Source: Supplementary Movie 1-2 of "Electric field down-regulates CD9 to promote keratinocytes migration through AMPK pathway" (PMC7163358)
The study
The authors apply a direct electric field, of a strength like that found at skin wounds, to cultured keratinocytes (the human HaCaT line and primary mouse cells). They film single cells and test whether the membrane protein CD9 and AMPK signalling have a part in how the cells respond.

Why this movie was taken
It is the field-treated half of a basic pair; Movie 1-1 shows HaCaT cells without a field. Here unmodified HaCaT cells plated on a slide are under 200 mV/mm throughout, delivered through silver electrodes, Steinberg's solution and agar bridges. It is a single greyscale panel with no fluorescent marker described; the imaging mode is not stated but looks like transmitted light. Images were taken every 5 min for 3 h (37 frames). No clock, scale bar or electrode label is visible in the frames seen, and which side is the cathode is not stated.

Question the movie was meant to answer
How do the shape, arrangement and movement of individual keratinocytes behave over 3 h in the field, and does any movement have a preferred direction?

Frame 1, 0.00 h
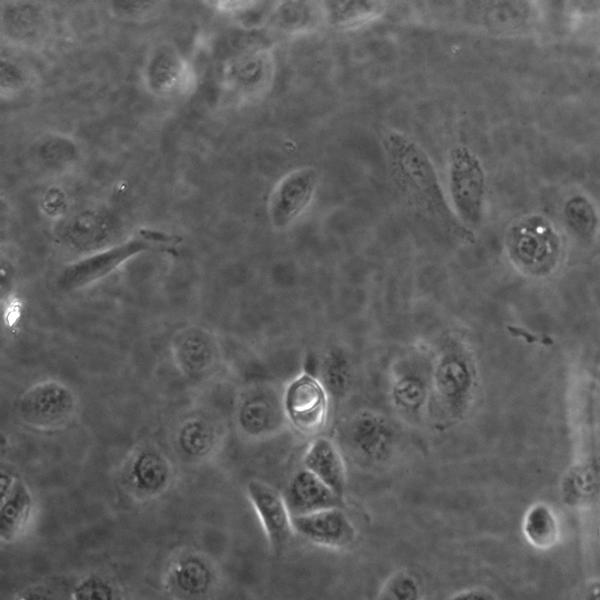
These are human HaCaT keratinocytes, plated sparsely enough that most can crawl alone. Each grips the substrate through integrins, pushes out an actin-driven lamellipodium and retracts its rear, while cadherin junctions can hold neighbours together. In skin, a wound short-circuits the epidermis's transepithelial potential, creating a lateral field with the wound as cathode. In other work, single keratinocytes migrate toward the cathode (PMC4437307), with EGF receptor redistribution and PI3K signalling implicated in sensing the field (PMC6036678). HaCaT reports disagree, however: one review gives the line as cathodal (PMC6036678), whereas HaCaT sheets have been filmed moving to the anode (PMC10365154, PMC7753989), so a direction alone could not identify the electrode. The wider study asks whether CD9, a tetraspanin that associates with integrins, and AMPK take part; here unmodified cells give the baseline response to 200 mV/mm.

At this first time point the population shows no obvious common polarity. Many cells are spread and rounded in outline, with a granular body around the nucleus and a thin, low-contrast margin, while several spindle-shaped cells point along different axes. One long cell tapers to a forked process, which could be a protrusion or a rear still attached. Four cells sit closely apposed, probably adhering to one another. Just beside them a thick, refractile cell with an internal curved boundary is poorly spread; it may be dividing, vacuolated or dying. Direction of travel cannot be judged yet, and the cathode side is unknown.

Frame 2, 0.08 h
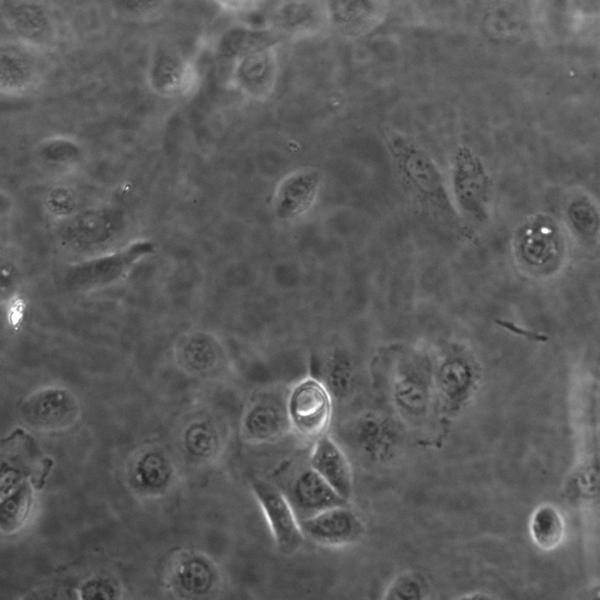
Over these five minutes, the cells remodel their edges much faster than they move their bodies. The long cell's forked process is gone, leaving a shorter blunt end. Its opposite end has hardly moved, so the process retracted without the cell advancing. That could be a failed protrusion or a detaching rear, so it does not yet reveal polarity.

Elsewhere, one of the paired cells at the far left has thrown out a broad, thin sheet with a dark, folded rim, probably an actin-driven lamellipodium whose edge is ruffling. Similar dark ruffle-like folds have appeared below the loosely paired cells and in the gap beside the four-cell cluster, whose cells remain apposed. These protrusions do not share one direction.

Nearly all cells and debris shift together slightly, so this is field drift rather than migration. The refractile cell keeps its internal boundary, showing no sign of completing division. Any directional bias from the field is not yet evident.

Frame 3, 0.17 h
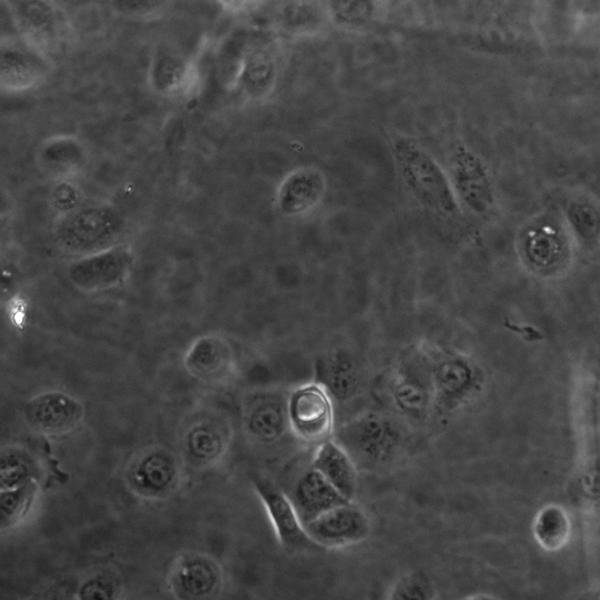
The keratinocytes are still mostly reshaping rather than travelling, and this interval is dominated by withdrawal. The long cell has pulled in its remaining blunt end and become a compact oblong, while its opposite end has barely moved beyond the shared drift. Actomyosin contraction after loss of adhesion probably drives this. The far-left pair's broad sheet has collapsed to a short, crumpled dark fold, and the ruffle beside the four-cell cluster has faded. These protrusions therefore lasted only minutes, as expected when lamellipodia fail to anchor through integrins.

A spread cell up and left of the refractile cell has developed a sharper, angular margin, suggesting that it has thickened or contracted there. The clustered cells remain apposed.

The refractile cell's inner boundary now encloses a rounder compartment, with no cleavage furrow; this favours a vacuole or an engulfed cell over division. Ten minutes in, no common direction is visible.

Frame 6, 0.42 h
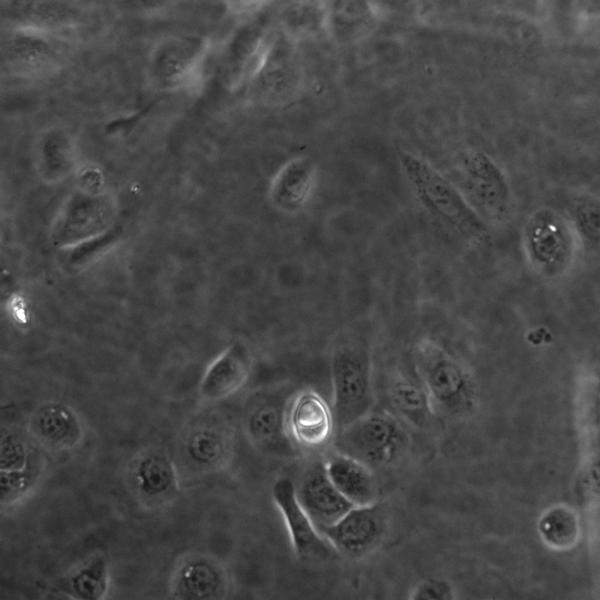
Some keratinocytes now begin to translocate as well as reshape. Measured against fixed debris, the four-cell cluster shifts away from the far-left pair, while the refractile cell beside it creeps on a different heading and others stay put, so drift alone cannot explain this. The cluster's uppermost cell pulls a tapered end off the refractile cell early on, leaving a rounded rear with a bright tip, as expected if actomyosin contraction peels off a trailing adhesion. The narrow cell loses its tapered end and gains a blunt knob, probably also a retracting rear. The four cells travel together, though brighter clefts suggest their contacts are under tension or loosening.

The cell up and left of the refractile cell sharpens into a spindle and moves the same general way, as does one of the paired spindle cells. Several neighbours stay put and the central lone cell shifts slightly backward, so a field bias is only suggestive.

The far-left pair fully withdraws its ruffled fold, and a small ruffle reappears below the loose pair and is gone again, so protrusions are still short-lived. One dark fold lies far from any in-focus cell and is probably loose material, so not every dark streak is a ruffle.

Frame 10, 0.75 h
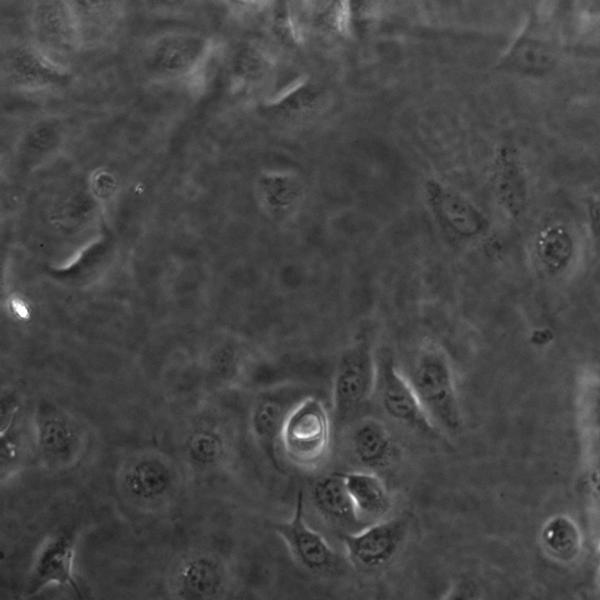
The cluster is breaking up as its members migrate. The lower cell pulls away from the middle one, opening a bare gap, and the narrow cell moves with it. Behind the narrow cell, the knob I called a retracting rear stretches into a needle-thin tail, still anchored near the refractile cell, so its body advances faster than its rear adhesion releases. The upper two cells stay in contact, their bright, buckled border suggesting a contracted or strained junction.

A direction shared by several cells is clearer. The longer paired spindle draws in its rear and moves away from the far-left cells, and its partner shifts too. But the lowest left-hand cell crawls the opposite way, trailing retraction fibres, and the central cell backs up. This is a partial bias, which the field cannot yet be credited with.

The refractile cell spreads a thin skirt around its base, so it is adherent and probably viable; its inner compartment persists. The spindle up and left of it re-flattens, so its polarity was transient.

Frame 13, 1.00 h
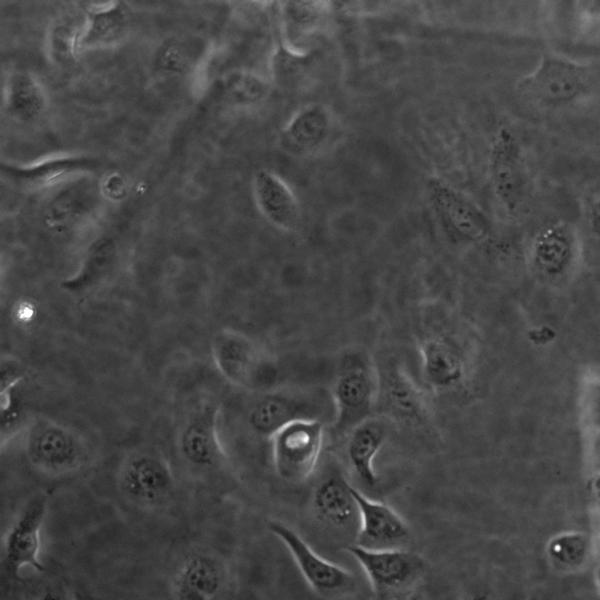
The cluster keeps breaking up one adhesion at a time as its members migrate at different speeds. The narrow cell's needle-thin tail shortens within five minutes and is then gone; a second corner draws out into a tapered rear, leaving a spindle that advances away from the refractile cell. Of the upper pair, one cell stays put while the other pulls away, trailing a taper still touching its neighbour. This supports a strained junction, with front traction and rear contraction probably outpacing release of adhesions. The lower cell moves the same way.

Debris near the right-hand cells barely shifts, so this is real migration. Two cells well above the cluster travel broadly the same way, and the central lone cell elongates along a similar axis. But the lowest left-hand cell still goes the opposite way, and one paired spindle withdraws its lower end and parts from its flattening partner, so the bias remains partial.

The refractile cell flattens and its bright inclusion shrinks, consistent with continued spreading.

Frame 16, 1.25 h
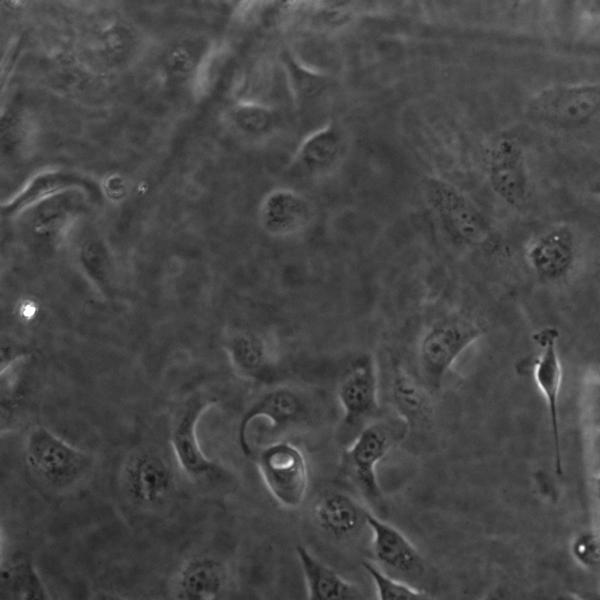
The refractile cell, which until now only crept, crawls faster. It rounds off its upper corners, becomes a smooth oval and covers more than half its own length in these fifteen minutes, nearly twice its advance in the previous fifteen, with its bright inclusion kept toward the rear. It shares only part of the former cluster's heading, travelling at a wide angle to it. Spreading and integrin traction have probably had to build up before it could crawl well. The neighbour behind it is left with a deep concave edge and a curved arm reaching toward the moving cell, as expected if their contact peels apart slowly.

The former cluster continues the same way, and several cells well above it follow, while the debris hardly moves. The common bias is therefore stronger, but not universal. The cell on the far side of the loose pair backs away from it, leaving a bright concave rear, and others barely travel. The central lone cell abruptly loses its spindle shape and rounds up without reversing, so elongation is not required for its displacement.

Near the right-hand debris, a bright spindle with a long tail appears within ten minutes and shifts quickly, so it may be weakly attached. Without an identified cathode or the control, the bias is still only consistent with electrotaxis.

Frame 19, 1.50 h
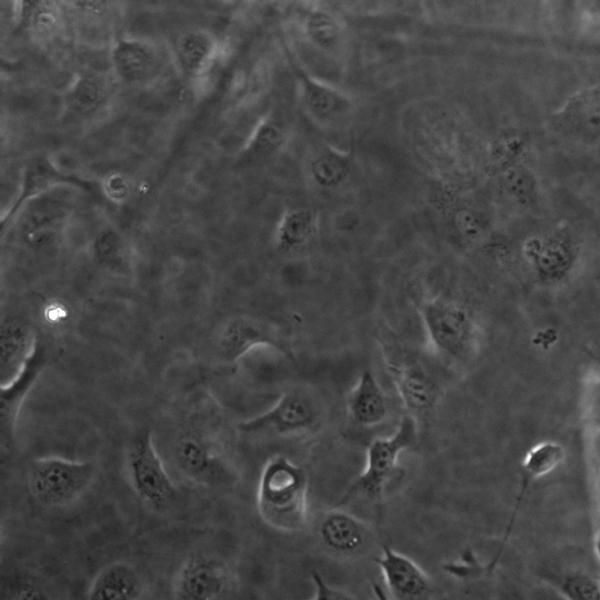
Most of the population keeps advancing along the shared heading, so the bias persists. Several upper cells move this way while the attached ring-shaped debris stays still, and new cells enter the field behind them. Many keep a bright, tapered or concave rear and a low, broad front, the expected polarity of crawling keratinocytes. The refractile cell also advances and broadens, with its inclusion still toward the rear.

The neighbour behind it draws in its curved arm within about ten minutes, leaving a short taper, so their contact has parted. The crescent-shaped cell fills in as it advances, probably by re-spreading.

The bright spindle rounds up at the end of its long process, which joins it to a small flattened pad. Body and pad both travel, but the pad also swings sideways, so it could be a leading foot giving traction to a weakly attached body or merely a tether.

Two cells behind the former cluster shift backward instead, one moving its concave edge to another side. Individual polarity can therefore still override or ignore the common bias.

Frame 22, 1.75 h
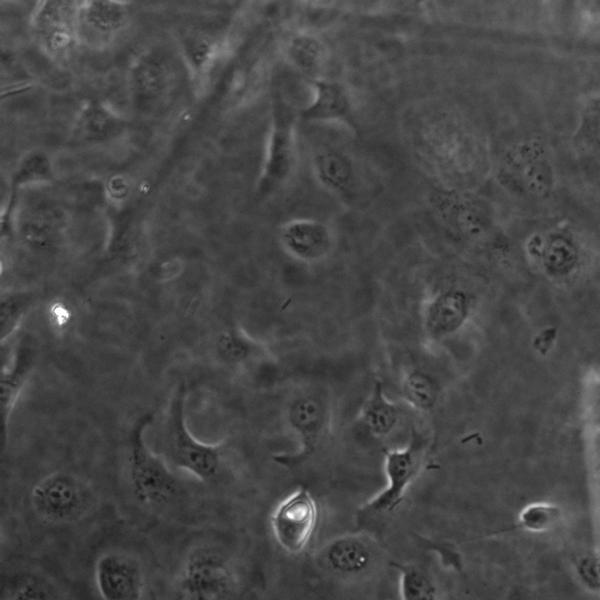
The keratinocytes are now shaped mainly by uneven retraction. Where a thin margin lets go between persistent adhesions, actomyosin tension probably draws the free edge into an arc. Two neighbours on the far-left side of the refractile cell, one of them the crescent-shaped cell, pull in their sheets this way, leaving curved arms and deep concave edges while their bodies barely advance. The cell that had moved its concave edge to another side loses it, and another cell's side taper swings into a hooked tail within ten minutes.

The refractile cell keeps advancing, its inclusion still rearward, but it narrows into a brighter, pointed lemon shape. Its spreading was therefore reversible. A former-cluster cell beside it and several upper cells also advance while attached debris stays put, so the bias persists. The forked cell near them, which was never part of that cluster, shifts mainly sideways and keeps a deep bright edge.

The bright spindle's body hardly advances while its pad swings sideways, so the process between them is more likely a tether than a leading foot. Dark rods that change place between frames are loose particles, or possibly bacteria, rather than ruffles.

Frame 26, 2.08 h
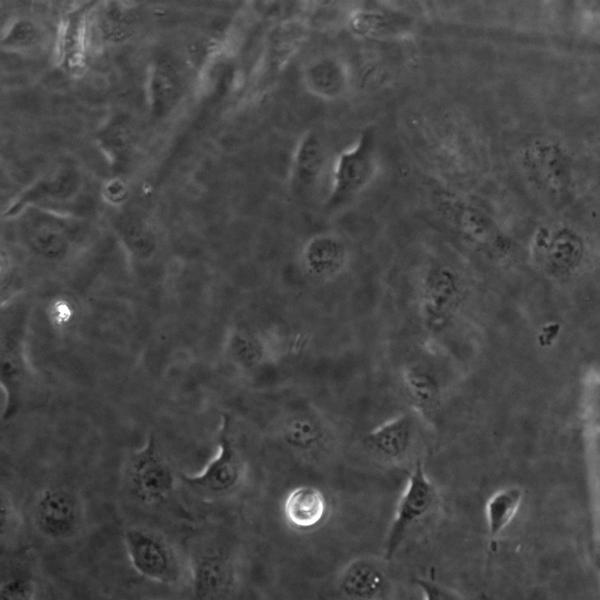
The refractile cell stops crawling and gives up its spread shape. Its pointed ends retract, making it almost round within five minutes and a bright sphere by ten; it then holds its place, slightly behind its earlier position. It has probably lost most of its adhesion while its cortex contracted. Mitotic rounding or early death could look the same, but the inclusion persists and there is no furrow or blebbing.

Elsewhere the shared heading continues, mostly by rear release. The forked cell near the former cluster straightens into a spindle as it advances, and the crescent-shaped cell shortens its arms as its body moves on. In the upper pair, the leading cell is flat until its rear sharpens into a bright scalloped edge over the last ten minutes. Attached debris stays put.

The bright spindle loses its tether by ten minutes, then keeps drifting toward the tether's former side, against the heading. Continued movement argues against simple recoil. An upper cell also fills in its concave edge and backs up, so the bias remains partial.

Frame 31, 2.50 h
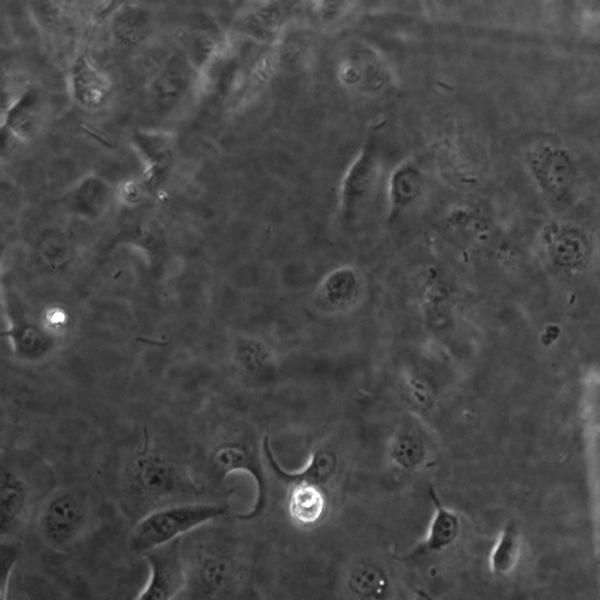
Keratinocytes are contracting and re-polarising near the refractile cell, while many others keep to the shared heading. The flat cell above it first brightens along its upper margin, then within ten minutes draws this into a deep crescent as its nucleus moves along the heading. The long trailing arm suggests an adhesion that resists actomyosin pull. The older crescent-shaped cell fills its concavity and opens a larger one on another side with little net travel, so its rear is relocatable. A nearby rounded cell stretches into a spindle that lies across the heading rather than along it, ending beside that cell's arm.

The refractile cell stays smooth and rounded for most of the interval, with a progressively grainier interior, then turns lumpy in the last five minutes without clearly shrinking. It has been round for about 40 min; without a furrow, mitosis and early death are still both possible.

The upper pair and central cell advance while the right-hand debris stays put, so the bias persists. The bright spindle first moves against the heading, then reverses. The ring-shaped debris, still for more than an hour, now creeps along beside a cell, as does the speck next to it, so that cell may be moving both.

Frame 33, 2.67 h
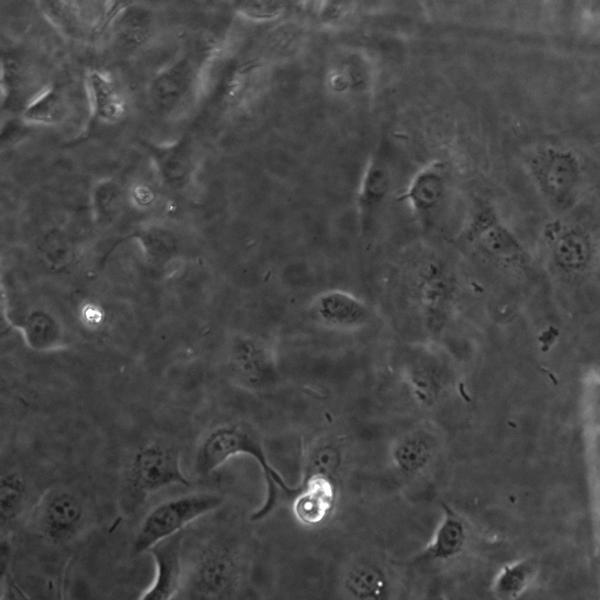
The refractile cell splits into two bright lobes within five minutes, with small lumps around the lower one, and both remain joined by ten. About 45 min of rounding followed by constriction fits mitosis, with cortical blebbing. But the lobes are unequal and the lower still holds a rounded inclusion, so fragmentation remains possible; two re-spreading daughters would favour division.

The upper pair and most upper far-left cells keep to the shared heading while the right-hand debris clump stays put. Several show bright, straight or concave rear edges, and the pair's leading cell trails a short fibre, as expected with incomplete rear release. The central cell lengthens across its own path yet still travels, at an angle to the heading, so its long axis does not predict its direction.

Beside the refractile cell, one crescent-shaped cell widens its hollow as its body backs away, while its neighbour shortens its arm and loses its bright concavity. A compact bright body on the far left travels fastest without visible spreading, so passive drift may explain its motion.

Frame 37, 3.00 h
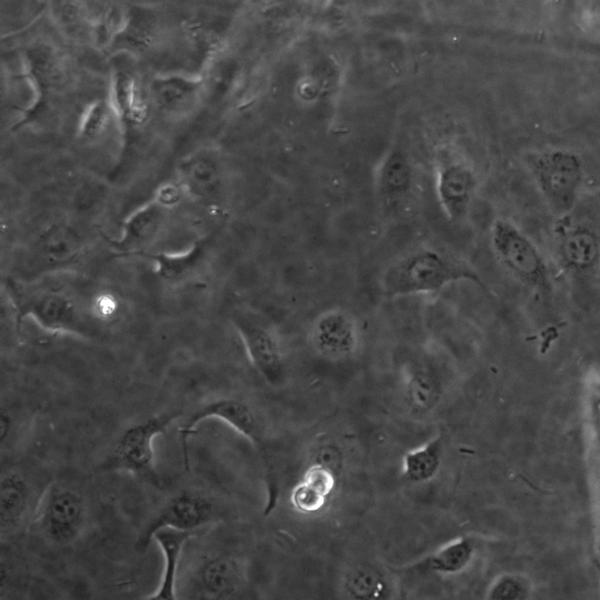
The refractile cell now looks more like it is finishing mitosis than dying. Within five minutes its lumpy mass resolves into two smooth spheres of similar size, which stay in contact to the end with the inclusion in the lower one. Neither presumed daughter has re-spread. A thin strand links the crescent-shaped cell's arm to the lower sphere and is no longer visible at the end, probably a contact that gave way.

The shared heading now breaks up by region. A wedge-shaped far-left cell advances steadily by more than its own length with other upper far-left cells, the upper pair follows more slowly, and the cell behind the central one narrows as a bright rear edge forms; the right-hand debris clump barely shifts. The ring-shaped debris and its speck move with the brightening margin they lie beside, supporting transport by a cell.

Around the dividing cell the trend is the reverse: the crescent-shaped cell and its neighbour back away, as does one upper cell, while the central cell rounds and travels at an angle to the heading. The population average keeps only one component of the earlier heading, so the bias is weaker than in the previous hour. Over three hours the field-treated population shows a lasting but incomplete directional bias. Calling it cathodal electrotaxis still requires the control and a known polarity.

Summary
HaCaT cells crawl by gripping the substrate through integrins, pushing out a lamellipodium and retracting the rear by actomyosin contraction; a field can bias where this cycle is oriented. At 0 h the population had no common polarity, and until about 0.17 h cells mostly withdrew protrusions without travelling. From about 0.42 h some translocated, and by 0.75–1.00 h a four-cell cluster was separating, its members sharing a general heading but releasing rear adhesions at different times. By 1.25–1.50 h many other cells moved this way, while a debris clump barely shifted. From then on many cells showed bright, concave or tapered edges, often at the rear. The bias was strongest at about 1.0–2.5 h and weakened in the last half hour, when cells around the dividing cell reversed while upper far-left cells advanced. One refractile, inclusion-bearing cell crept from early on, crawled faster from about 1.0–1.25 h, rounded from 1.83 h, constricted at 2.58 h and was two touching spheres at 3.00 h, probably through mitosis. The molecular steps are inferred; no marker reports integrins, actomyosin, CD9 or AMPK.

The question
Mostly. Cells changed from mainly rounded, spread outlines and a few spindles at 0 h to many crescents, wedges and tapered forms by 1.25–3.00 h, and the cluster dispersed. Movement had a preferred direction, toward the lower right of the field. After removing stage drift, 12 of 18 cells followed from the first frame ended within 60° of this heading; three went clearly the other way, one of them far. On a scale where 0 is random and 1 is perfectly aligned, ten-minute movements scored about 0.42 over the whole movie, against 0.05 in the no-field Movie 1-1, whose cells also moved actively. The vector-transfected pair behaved similarly (0.51 with field, 0.11 without), and both field movies shared the rightward component. This supports an effect of the field, but each condition is one movie and the cells are not independent. The movie cannot show that the direction is cathodal; that needs the electrode polarity and preferably a field reversal, especially since HaCaT sheets have been reported to move to the anode (PMC10365154).

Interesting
First, the refractile cell crawled with a persistent inclusion, then apparently divided about 45 min after rounding. The inclusion could be a vacuole or an engulfed cell, inherited by one daughter. Division is likely, the inclusion's identity uncertain. Longer filming with DNA, membrane and lysosome labels would test both.

Second, deep concave edges became common, and one crescent-shaped cell moved its hollow to another side with little net travel. Movie 1-1 shows mostly spindles and angular cells with spiky or lobed margins and few such deep crescents, though its optics and density differ. Rear identity may be reset by local adhesion loss, which could explain cells escaping the bias. The shape change is clear, the mechanism a guess. Imaging paxillin and myosin II, with mild myosin inhibition and field reversal, would test it.

Third, dark rods recur, look more numerous by 3.00 h, and are not obvious in Movie 1-1. They could be bacteria or loose particles; I am unsure. Contamination could itself alter cell shape or movement. DNA staining, culture of the medium and rod counts with and without the field would distinguish these.

